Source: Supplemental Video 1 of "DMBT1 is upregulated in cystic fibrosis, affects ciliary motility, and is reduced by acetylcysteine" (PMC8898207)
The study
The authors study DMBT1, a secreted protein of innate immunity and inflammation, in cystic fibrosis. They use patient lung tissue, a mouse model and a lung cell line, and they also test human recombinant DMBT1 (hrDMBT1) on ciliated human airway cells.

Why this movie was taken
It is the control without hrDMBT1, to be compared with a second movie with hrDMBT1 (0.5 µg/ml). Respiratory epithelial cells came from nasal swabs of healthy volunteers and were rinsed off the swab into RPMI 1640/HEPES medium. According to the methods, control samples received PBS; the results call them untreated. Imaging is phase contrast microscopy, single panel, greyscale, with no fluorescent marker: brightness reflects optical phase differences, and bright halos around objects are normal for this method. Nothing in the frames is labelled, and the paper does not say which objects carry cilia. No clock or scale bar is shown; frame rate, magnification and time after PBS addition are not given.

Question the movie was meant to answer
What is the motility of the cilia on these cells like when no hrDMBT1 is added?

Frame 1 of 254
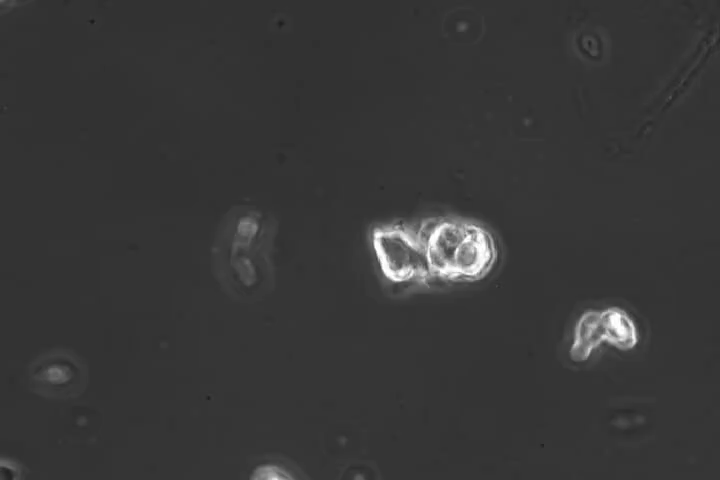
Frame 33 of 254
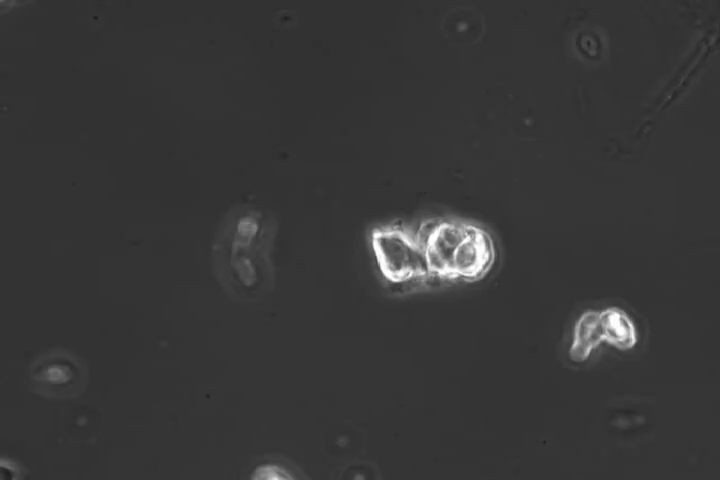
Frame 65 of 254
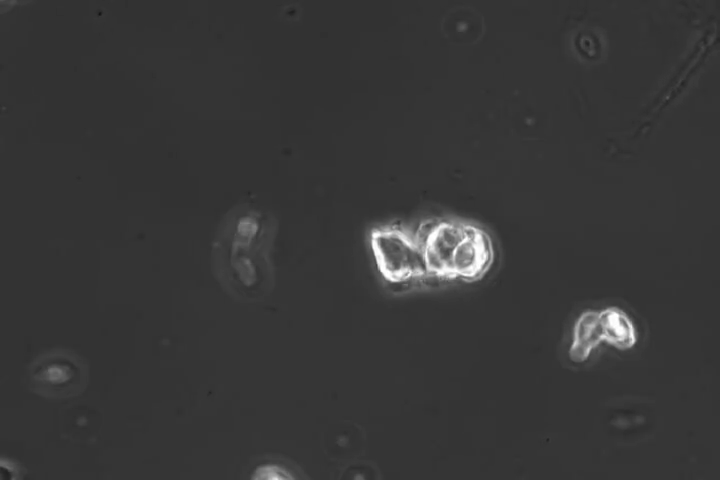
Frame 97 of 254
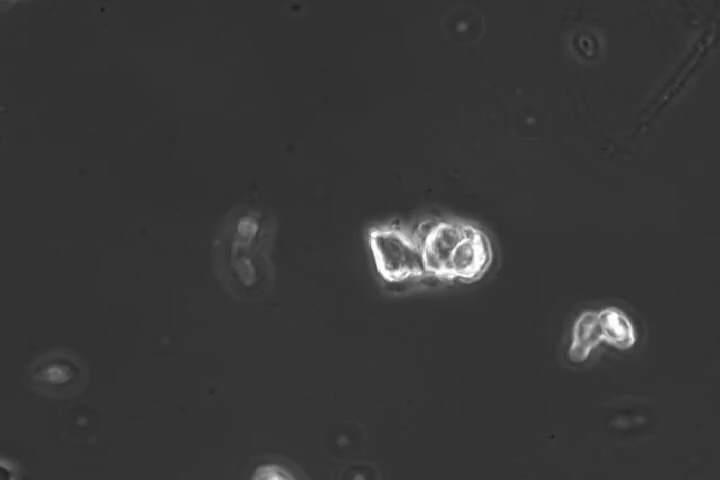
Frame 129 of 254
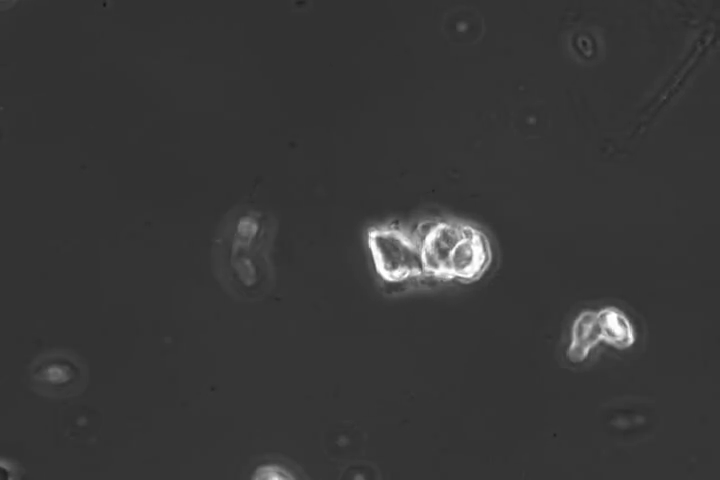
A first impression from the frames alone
Two neighbouring stretches of one clump run at different rhythms, in a ratio near 3:2. The notes record notch flashes every 10.3 frames on average, with three cycles in each interval up to frame 250. The dark patches beneath the angular cell return about every 15 to 17 frames and less regularly. Neighbouring cilia in an intact epithelium usually couple through the fluid and through shared cell orientation. Two persistent rates side by side therefore suggest weakly coupled tufts, perhaps on separate cells. The ratio is close to three notch cycles per two angular-cell cycles, so partial frequency locking is also possible, but the slower period is too loosely known to claim this. Slow transport of mucus through one tuft, or a second tuft undersampled by the camera, could also give the slower rhythm.

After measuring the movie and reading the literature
Neighbouring cilia tufts beat at different rates
In the one clump of untreated human nose cells that could be measured, the fastest patch of what are probably beating cilia runs about 1.5 to 1.7 times faster than two patches beside it, and the patches do not beat in step.

Missing tests first: there is one clump, no cilia or membrane marker, no frame rate and no second control, so cell assignment and cause cannot be settled here.

The control movie was meant to show how nasal cilia move without DMBT1. The paper calls that movement "regular" and plots one mean, about 7 Hz. On the single active clump, one number is not enough.

With drift and rocking removed, the notch between the angular and rounded cells flickers every 10.26 frames, evenly over 20 cycles. Beside it, under the angular cell, the period is about 17.5 frames, and farther left about 15. Narrow strips show steps rather than a slope: about 0.067, 0.058 and 0.098 cycles per frame. The first reader was right that neighbours differ, but there are at least three rates, and only the outer patch is near 3:2 (1.47); the patch touching the notch is at 1.69.

Artefacts were tested. The peaks survive locking to either cell and regression on body motion, although the inner patch shares part of the body's slow rhythm. Background has no such peaks, and the codec's own period is four frames. Aliasing would need one tuft nearly ten times faster than its neighbour (inference).

Evidence against is real. Against correlated noise only the notch peak exceeds every simulation. The outer patch changes between halves, and one of four box choices moves it to 0.0622.

Are the patches coupled? They are not in 1:1 step: the slow patches slip 6.8 and 8.8 cycles against the notch in 220 frames. A tight 3:2 lock is unlikely, because the test found 40 of 40 synthetic ones. Loose locks are often missed, and 7:4 was found in only 10 of 40 at best, so the 5:3 and 7:4 hints (p=0.06) stay open. The body moves sideways with the fast rhythm and rotates mainly with the slow one.

The best explanation is several tufts with different rates and coupling too weak to unify them. The nearest known result is zebrafish nose, where stable frequency patches limit synchrony to local scale; human bronchial cultures also show frequency scatter. What is new is only the setting. No repeat was possible: the treated movie has too few cycles, and the other objects in the control field show no rhythm. The practical message, from one clump, is that a single beat frequency may hide differences between neighbouring tufts.

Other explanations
1. Body rocking moving bright edges through fixed boxes, about 5% as whole cause. Against: peaks survive locking to either cell; the outer patch runs at 0.0665 while the body beneath moves at 0.0575 and 0.098, R2 0.09. For: the inner patch shares the body's slow rhythm (R2 0.26; its power share at 0.058 falls from 0.49 to 0.30 after regression), and notch R2 is 0.43, though a tuft driving the body would look the same.
2. Camera aliasing of a fast tuft, about 3%. Against: 0.058 as an alias needs at least 0.94 cycles/frame, about 9.6 times the notch rate (inference). The decimation in a check cannot rule out aliasing in the camera. If both were aliased, the 1.3% notch period scatter would demand about 0.1% stability.
3. Compression, about 2%. Codec period in background is 4.0 frames; no matching background peak.
4. Mucus or debris moved through one tuft, about 7%. No net transport seen in the kymograph, weak evidence.
5. Higher-order locking between real tufts (compatible with the main reading): tight 3:2 on the outer patch under 5%; loose 3:2 about 10%; 5:3 or 7:4 on the inner patch about 15%, since p=0.06 and power is low.

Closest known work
Nearest: PMC9940908 (opened), zebrafish nose and adult brain. Beat frequency is heterogeneous, organised in stable patches that limit synchrony to local scale; a cell's frequency matches its patch. Same: frequency plateaus, no global synchrony. Differs: intact fish tissue. Left as new: only the setting, one detached human nasal clump with a 1.5-1.7-fold mismatch.
PMC5799192 (opened), human bronchial cultures: mean 18.3 Hz, dispersion +/-3.2, a frequency map; cilia beat "at their own frequency" and cilia on one cell share a frequency. Same: human airway variation. Differs: cultured sheet; no pairwise phase test in the passages read.
PMC10394421 (opened): airway-culture frequency maps with percentile scatter; a method paper.
PMC4113993 (opened): Volvox cell pairs lock despite about 10% mismatch when close, and slip or drift when farther apart. Same physics; different organism, smaller mismatch.
PMC6467870 (opened): loss of ciliary coordination with distance in human airway cultures. PMC5364668 and PMC10527713 (opened): nasal brushings; nothing on neighbouring frequencies in the passages read. PMC4518898 (abstract only): automatic beat frequency from stabilised nasal brushing videos.

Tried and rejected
Two-rhythm summary: at least three rates fit better. One 3:2 ratio for the whole slow edge: rejected (1.69 next to the notch). Claim of "no locking": narrowed to no 1:1 synchrony and no tight 3:2, after synthetic locks showed low power. Rocking: whole-clump and single-cell registration, regression. Codec periodicity. Frame decimation unchanged, but does not test camera aliasing. A patch under the round cell moves between 0.06 and 0.09, so it is not counted as a fourth rhythm. Other objects in the field: no rhythm. Conversion to Hz: frame rate unknown.

